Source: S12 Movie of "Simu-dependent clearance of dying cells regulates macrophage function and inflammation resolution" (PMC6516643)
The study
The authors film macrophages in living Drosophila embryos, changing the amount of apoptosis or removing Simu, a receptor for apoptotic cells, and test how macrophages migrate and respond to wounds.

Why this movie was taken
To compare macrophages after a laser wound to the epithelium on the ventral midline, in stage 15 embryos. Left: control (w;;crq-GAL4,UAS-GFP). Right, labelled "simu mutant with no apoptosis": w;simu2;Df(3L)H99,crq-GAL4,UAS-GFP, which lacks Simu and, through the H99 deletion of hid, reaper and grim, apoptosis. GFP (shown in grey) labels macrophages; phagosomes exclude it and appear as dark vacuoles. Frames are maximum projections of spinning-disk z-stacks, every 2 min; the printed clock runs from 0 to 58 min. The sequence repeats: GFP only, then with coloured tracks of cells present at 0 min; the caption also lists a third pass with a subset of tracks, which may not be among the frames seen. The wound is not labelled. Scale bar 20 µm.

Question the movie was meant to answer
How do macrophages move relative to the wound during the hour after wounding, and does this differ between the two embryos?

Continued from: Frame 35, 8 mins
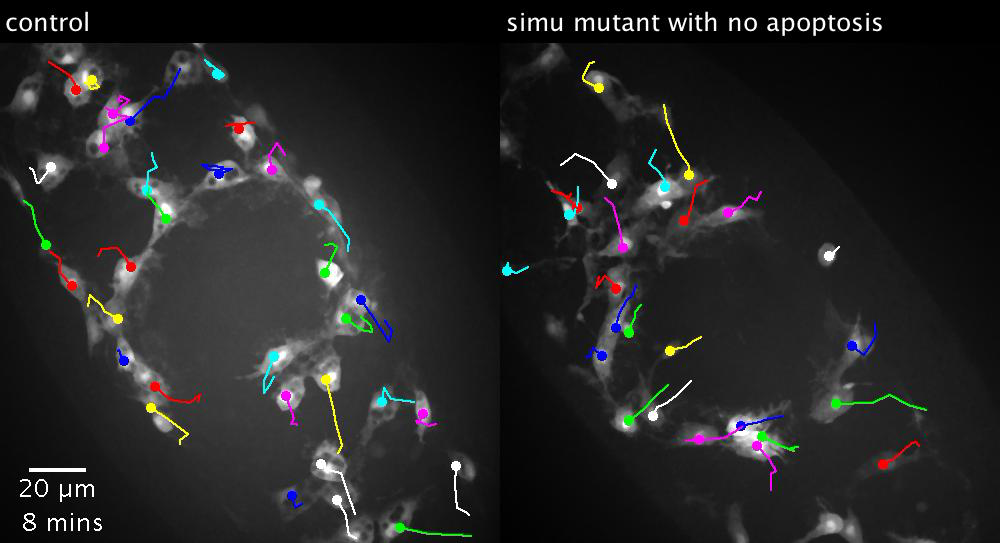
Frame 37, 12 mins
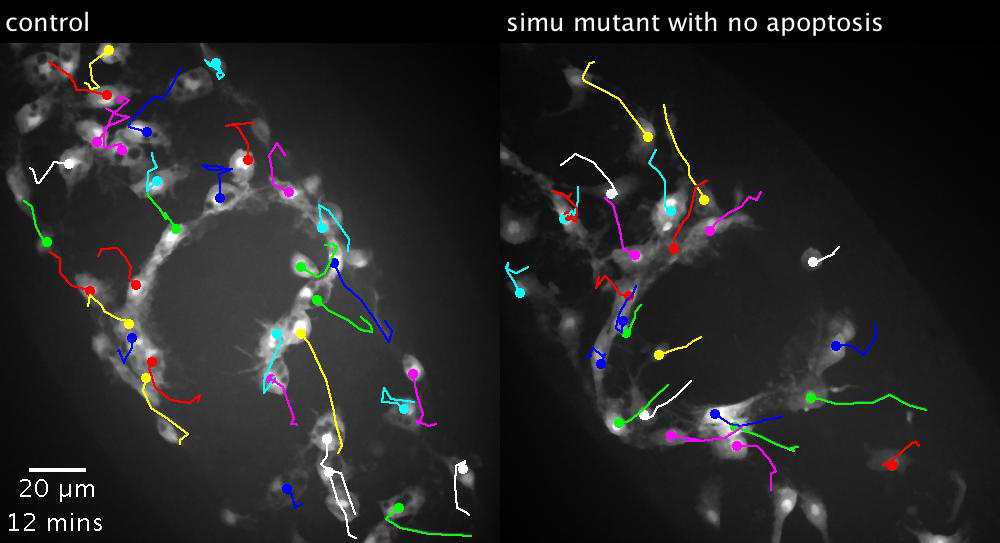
The macrophages' approach now turns into ring building in both embryos, with cells beyond the rim closing in while rim cells slide along it. In the control, the leading vacuole-laden cell advances about 18 µm from outside the open end, and a neighbour moves about 16 µm along the flank, so a compact, filopodia-fringed chain forms there by 10 min. The apex cells also move inward, by 8–11 µm, though one macrophage separates from its rim partner and stays behind. Coordinated shifts in linked cells fit tension passed through contacts, but each could be crawling toward the wound.

The mutant's upper cells converge on the rim, one by about 24 µm, mostly after 10 min. That 6 µm/min argues against a basic motility defect, unless neighbouring cells were confused in tracking. A four-cell cluster slides 7–10 µm toward the crowded flank while a sparse-flank macrophage advances about 9 µm behind it and keeps a fine process toward it. The outward-moving pair has nearly stopped, so its early drift was transient.

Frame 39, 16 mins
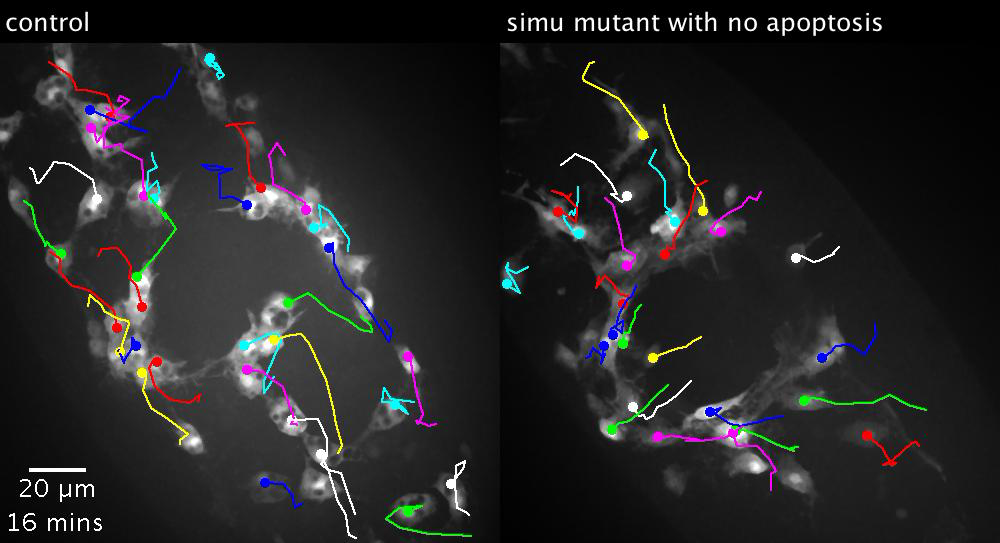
The control macrophages break their arc open while closing the ring elsewhere. Once the apex link parts at 14 min, the flank-side cell slides about 22 µm along the rim at a steady 5 µm/min, while the apex cells opposite shift 8–11 µm, partly away from it. Elastic recoil alone should slow quickly, so active retraction or crawling, perhaps after contact repulsion, probably contributes. Across the ring, the inner group moves mostly after 14 min, by 6–10 µm, as a fine process links it to the nearly stationary flank cluster. Pulling through that bridge is plausible.

Outlying control cells diverge: one travels about 17 µm toward the rim, while another apparently moves 21 µm outward into a clump. The bright cell inside the ring dims and stretches toward the inner group as its track ends at 14 min; a bright cap on that group at 16 suggests that it joined them, at least briefly.

The mutant's fast recruits nearly stop near the rim, suggesting arrest on arrival. Sparse-flank cells still advance 3–6 µm, an outlier about 13 µm, and untracked cells also approach, so recruitment extends beyond the tracked set.

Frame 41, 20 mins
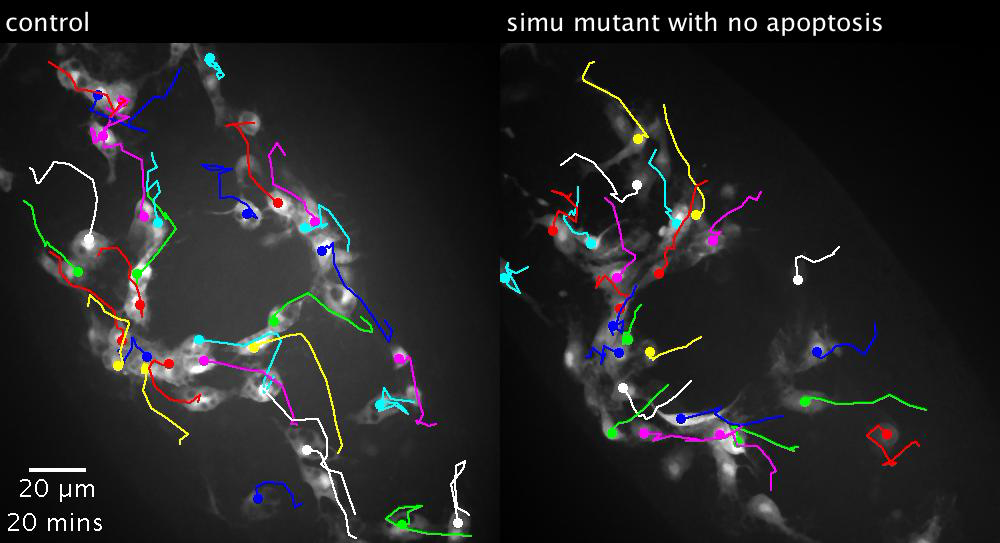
The control macrophages close one side of their ring by splitting the inner group. Its two front cells cross about 15 µm into the flank cluster, one quickly by 18 min and the other at a steady pace, while the pair behind slows after 18 min and becomes the spindles seen earlier. The cluster shifts only about 4 µm to meet them, so if contraction through the bridge helps, the larger group probably acts as anchor; the front cells may equally crawl. Behind this join, two vacuole-laden cells advance 14–15 µm and touch by a thin process. The flank chain gains two cells sliding 8–9 µm down the rim, but detaches from the cluster at its other end by 20 min.

In the mutant, the spindle cell keeps moving toward the crowded flank by about 10 µm at steady speed after its bridge fails, favouring crawling over recoil. The sparse-flank macrophage hardly shifts. Upper recruits still mostly dwell near the rim, supporting arrest on arrival, and one outlier moves outward about 7 µm.

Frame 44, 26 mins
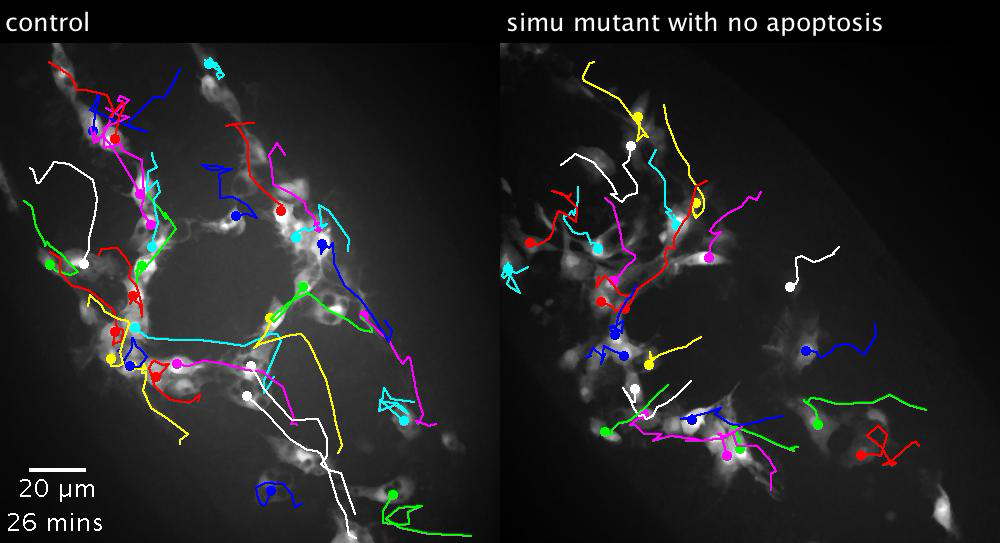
The control macrophages now show that contacts are swapped along the rim rather than simply added. The front cell from the split inner group keeps crossing into the flank cluster, about 23 µm at a steady 4 µm/min, while the spindle pair reverses and retraces 12–16 µm toward the opposite arm. Contact repulsion could part them, or new partners may pull each side. A recruit covers roughly 28 µm from outside toward the place they leave.

A vacuole-laden macrophage first reaches the flank chain with a long process, then its body jumps about 14 µm between 22 and 24 min. This order fits anchoring followed by contraction. The apex cell's body moves only about 4 µm despite its longer bridge, so a contact does not guarantee pulling.

In the mutant, approach stalls. Most upper recruits still dwell at the rim, though one slides about 17 µm along it and another retreats about 14 µm. A sparse-flank cell backs off about 9 µm, while an outlier there shifts 11 µm mostly sideways. Lower-cluster and upper cells also draw back by about 8 µm, so outward drift outweighs arrival among the tracked cells, while control recruits still stream in.

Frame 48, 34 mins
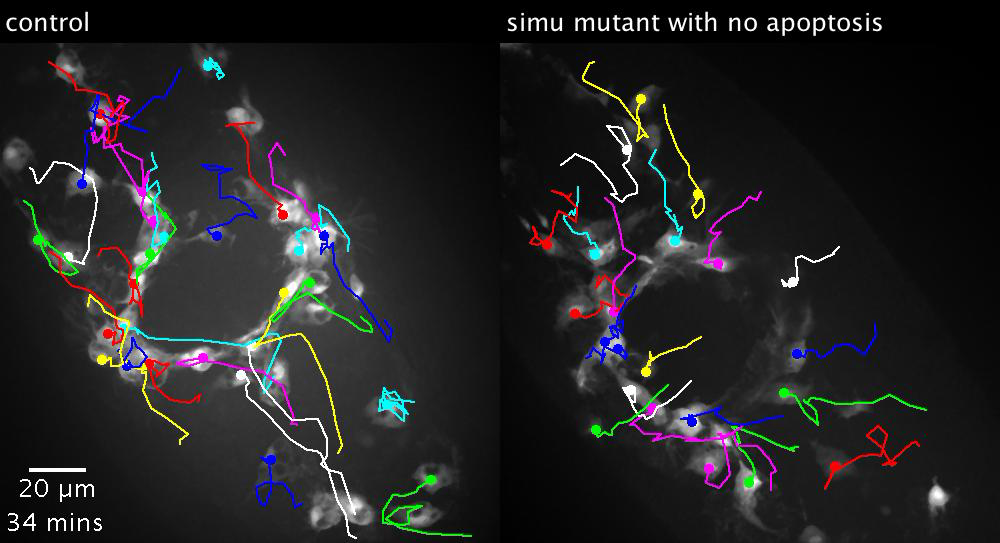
The macrophages mostly hold their rims now, while some cells still leave, so arrival alone does not set ring thickness. In the control, two recruits from outside dock on the rim with only 6–8 µm more inward travel. One spindle cell slides about 10 µm along its arm, and a cell in the thin row reverses by about 9 µm, so docked cells stay motile. The apex cell, which I said barely followed its bridge, shifts about 8 µm toward the flank chain, mostly at 28–30 min, so any pull may simply be delayed. An outer pair parts: one cell jumps 13 µm toward the ring after 32 min while its partner drifts outward.

In the mutant, a rim-hugging process clearly joins the upper recruits to the crowded flank by 32 min, although a track line partly hid it before. A sparse-flank cell advances about 16 µm, mostly by 30 min. Two cells leave the lower cluster, each by 11–12 µm; one turns back by about 7 µm, so retreat is reversible and attraction probably persists.

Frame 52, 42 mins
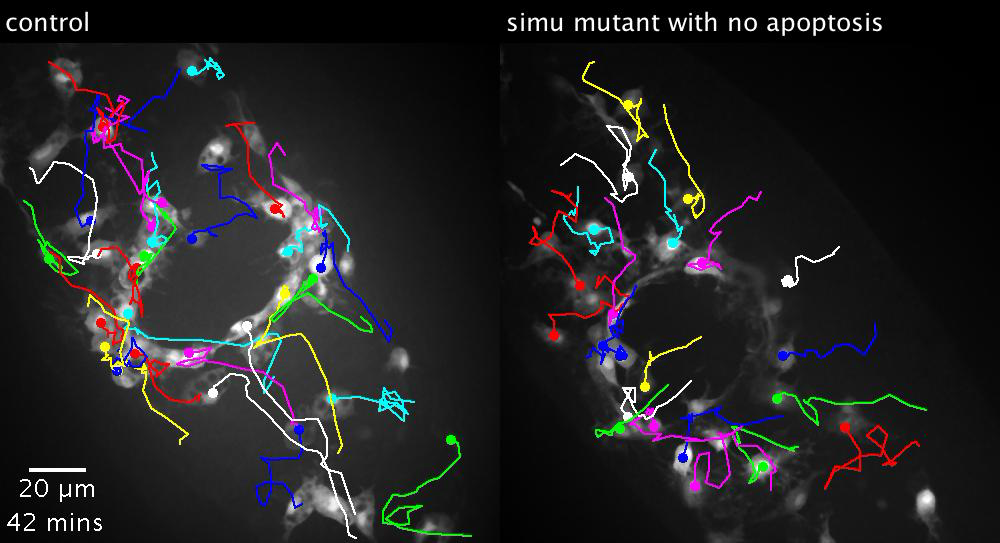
The mutant's macrophages complete most of their ring by spreading rather than by bringing many more cell bodies in. On the sparse side, thin lamellae and processes become a continuous arc between 36 and 42 min, while tracked bodies there shift only about 5 µm or less. An upper rim macrophage slides about 11 µm along its long process, then partly back, so this cover is held by mobile cells. Beyond the crowded flank one cell does approach, by almost 20 µm. Loss continues: one bright lower-cluster cell moves outward about 15 µm after 36 min, leaving a spiky neighbour behind, and another backs off 8 µm. An earlier leaver turns back, supporting reversible retreat.

In the control, recruitment is still starting in some cells. A macrophage that shuttled in place until 36–38 min then heads about 18 µm toward the ring, and another advances about 15 µm; late release from competing contacts or delayed wound cues could explain this. An outer neighbour moves away instead. The stalked cell at the gap draws back about 9 µm toward its arm and dims, still projecting as a knob at 42 min, while that end stays open.

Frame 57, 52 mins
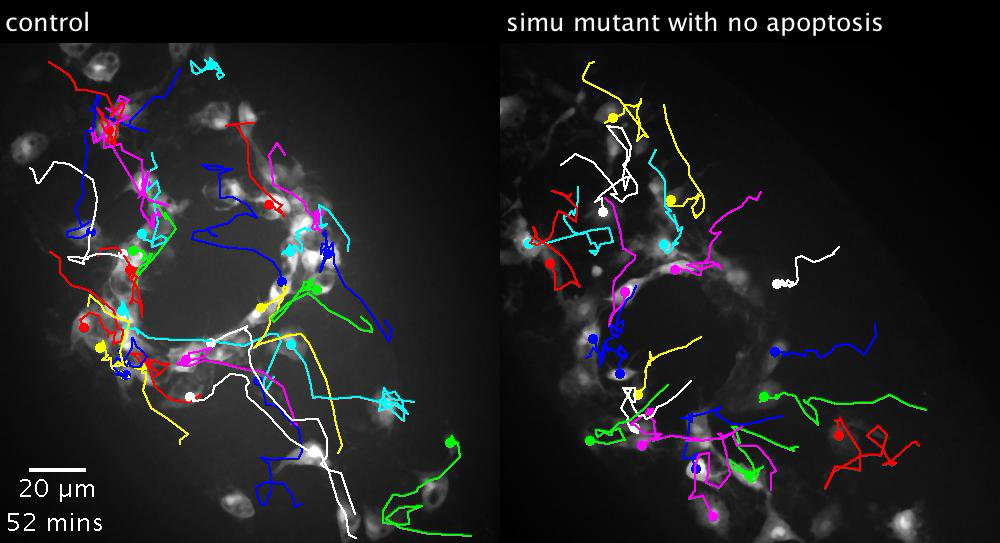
The control macrophages keep adding cells to the rim, while the mutant's reposition and lose some nearby. In the control, the late-starting recruit continues about 24 µm, pausing near 44–46 min before accelerating to 3–4 µm/min and reaching the ring, which fits release from competing contacts. A neighbour moves roughly 22 µm inward, while a rim cell slides 13 µm along the edge. The stalked cell's track leaves its arm after 42 min and crosses the opening by about 35 µm, first at 5–6 µm/min, then slowing as it meets the opposite arm. Only a faint body marks this path at 44 and 46 min, so the cell probably crosses at another depth; if so, the centre can be crossed without being filled.

In the mutant, two upper rim cells slide about 10 µm and a bright strand links them, but the sparse-side arc dims by 52 min. A crowded-flank cell becomes an isolated spindle inside the rim. Outside, one macrophage retreats about 23 µm, mostly after 46 min, and another 13 µm. Weak retention could explain this, though neither was firmly docked.

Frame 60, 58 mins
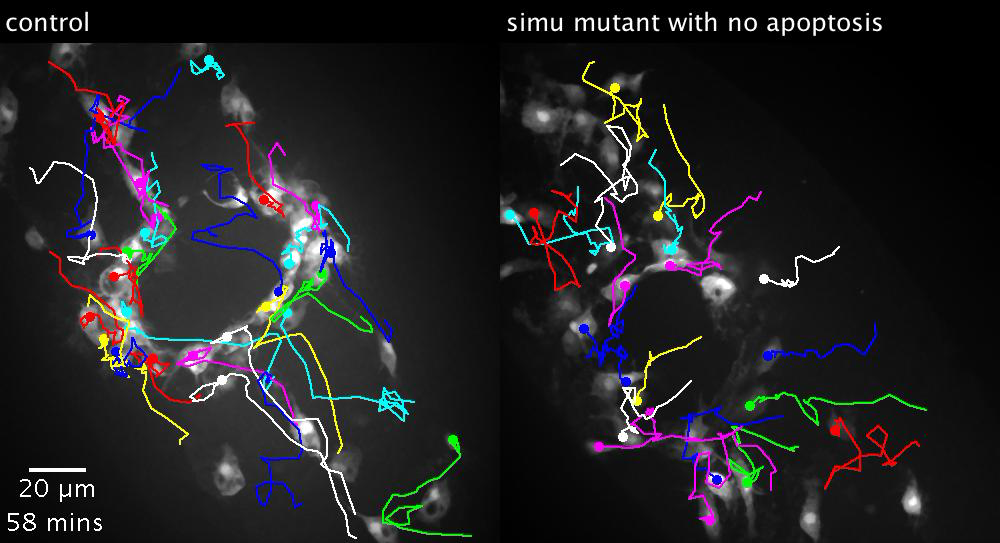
The control macrophages maintain their ring while tightening its outer layers. One cell slides about 13 µm along the outer face, another shifts about 11 µm inward, and the leader of the trailing file moves about 9 µm toward the rim, so some recruitment continues at almost an hour.

The mutant's cover on the sparse side opens in its upper part because protrusions retract. A broad lamella and thin arc are present there at 54 min but largely gone by 56, as a rim macrophage becomes compact, bright and visibly vacuolated; gathering its spread cytoplasm would explain this, although a change in depth could contribute. The lower sparse-flank cells keep their fan-shaped lamellae on the rim to 58 min and their bodies creep 3–5 µm inward, so this is partial loss of cover, not departure of that group. Elsewhere one upper cell advances about 13 µm, while others retreat 10–19 µm.

Across the hour, both embryos recruit macrophages, but the mutant maintains less stable cover. Weaker retention is plausible; fewer, uneven starting cells, and one embryo per genotype, prevent a firm conclusion or separation of Simu from apoptosis loss.

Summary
Macrophages beneath the ventral epithelium move toward damage by actin-driven crawling, probably guided by wound signals such as hydrogen peroxide, and exchange contacts as they gather. At 0 min, control cells carry phagosomes, while most mutant cells, with few corpses to clear, lack large vacuoles and some are strongly branched. Both populations surround a largely cell-free region and begin approaching within 4 min, often at 3–5 µm/min. Control macrophages form an arc by 10 min, break it at 14, swap partners through 26, and nearly enclose a smooth oval by 28. They keep packing this rim, with late recruits arriving around 50 min, though one end stays loose and some cells leave. Mutant macrophages border the crowded flank first; their approach stalls at 20–26 min, and they nearly complete a ring at 42–44, largely by spreading thin lamellae. That cover thins from about 48 min, and by 56 the upper part of its sparse-side arc has retracted while the lower part remains. Neither population fills the centre.

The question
The movie answers partly. Macrophages in both embryos approach the presumed wound, slide along its rim and sometimes leave. Early attraction and speed look similar (0–6 min), so neither obviously requires Simu or apoptosis. The embryos differ in persistence. The control keeps a dense ring from 28 to 58 min; mutant cover is later and thinner. The final pass (frames 61–120) tracks six of about 26 starting mutant cells but one of about 32 control cells. Five of the six mutant cells approach, then end about 20–30 µm farther out; the sixth turns back only slightly. The makers chose these cells, and one distance rule applied to all usable tracks separates the embryos less clearly (six of 23 against five of 30), because it also counts distant wanderers and control cells that cross within the ring. Weaker retention is therefore the best reading, limited by one embryo per genotype, fewer and uneven starting cells and an unlabelled wound. Another embryo of the same genotype (S9 Movie) builds a dense ring that persists to 58 min, so thin cover is not obligatory. This comparison cannot separate Simu from apoptosis loss.

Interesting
1. A control macrophage joins the flank chain by a long process, then its body jumps about 14 µm at 22–24 min. Contacts may transmit actomyosin tension that helps build the ring; colliding fly hemocytes do build tension across contacts (PMC4398973). I am moderately sure of the order, less of the force. Cutting bridges by laser while imaging myosin would distinguish pulling from crawling.

2. A stalked control macrophage vanishes from its arm at 42–44 min, and a faint body then crosses the opening to the opposite arm by 48, along the stalked cell's track. It probably crosses at another depth. Confidence is moderate that a cell crosses, lower that it is the same one. Full z-stacks, or photoconverting that cell, would decide.

3. Macrophages in both embryos border an oval about 45–50 µm across without filling it. Edge adhesion or lack of substrate could stop them. In another control embryo (S13 Movie), annexin V, which binds phosphatidylserine, gathers where macrophages ring the wound. A rim carrying this Simu ligand might help hold cells, which would fit weaker retention without Simu, but this is a guess. Imaging annexin V, epithelium and macrophages together in simu, H99 and simu;H99 embryos would test it.

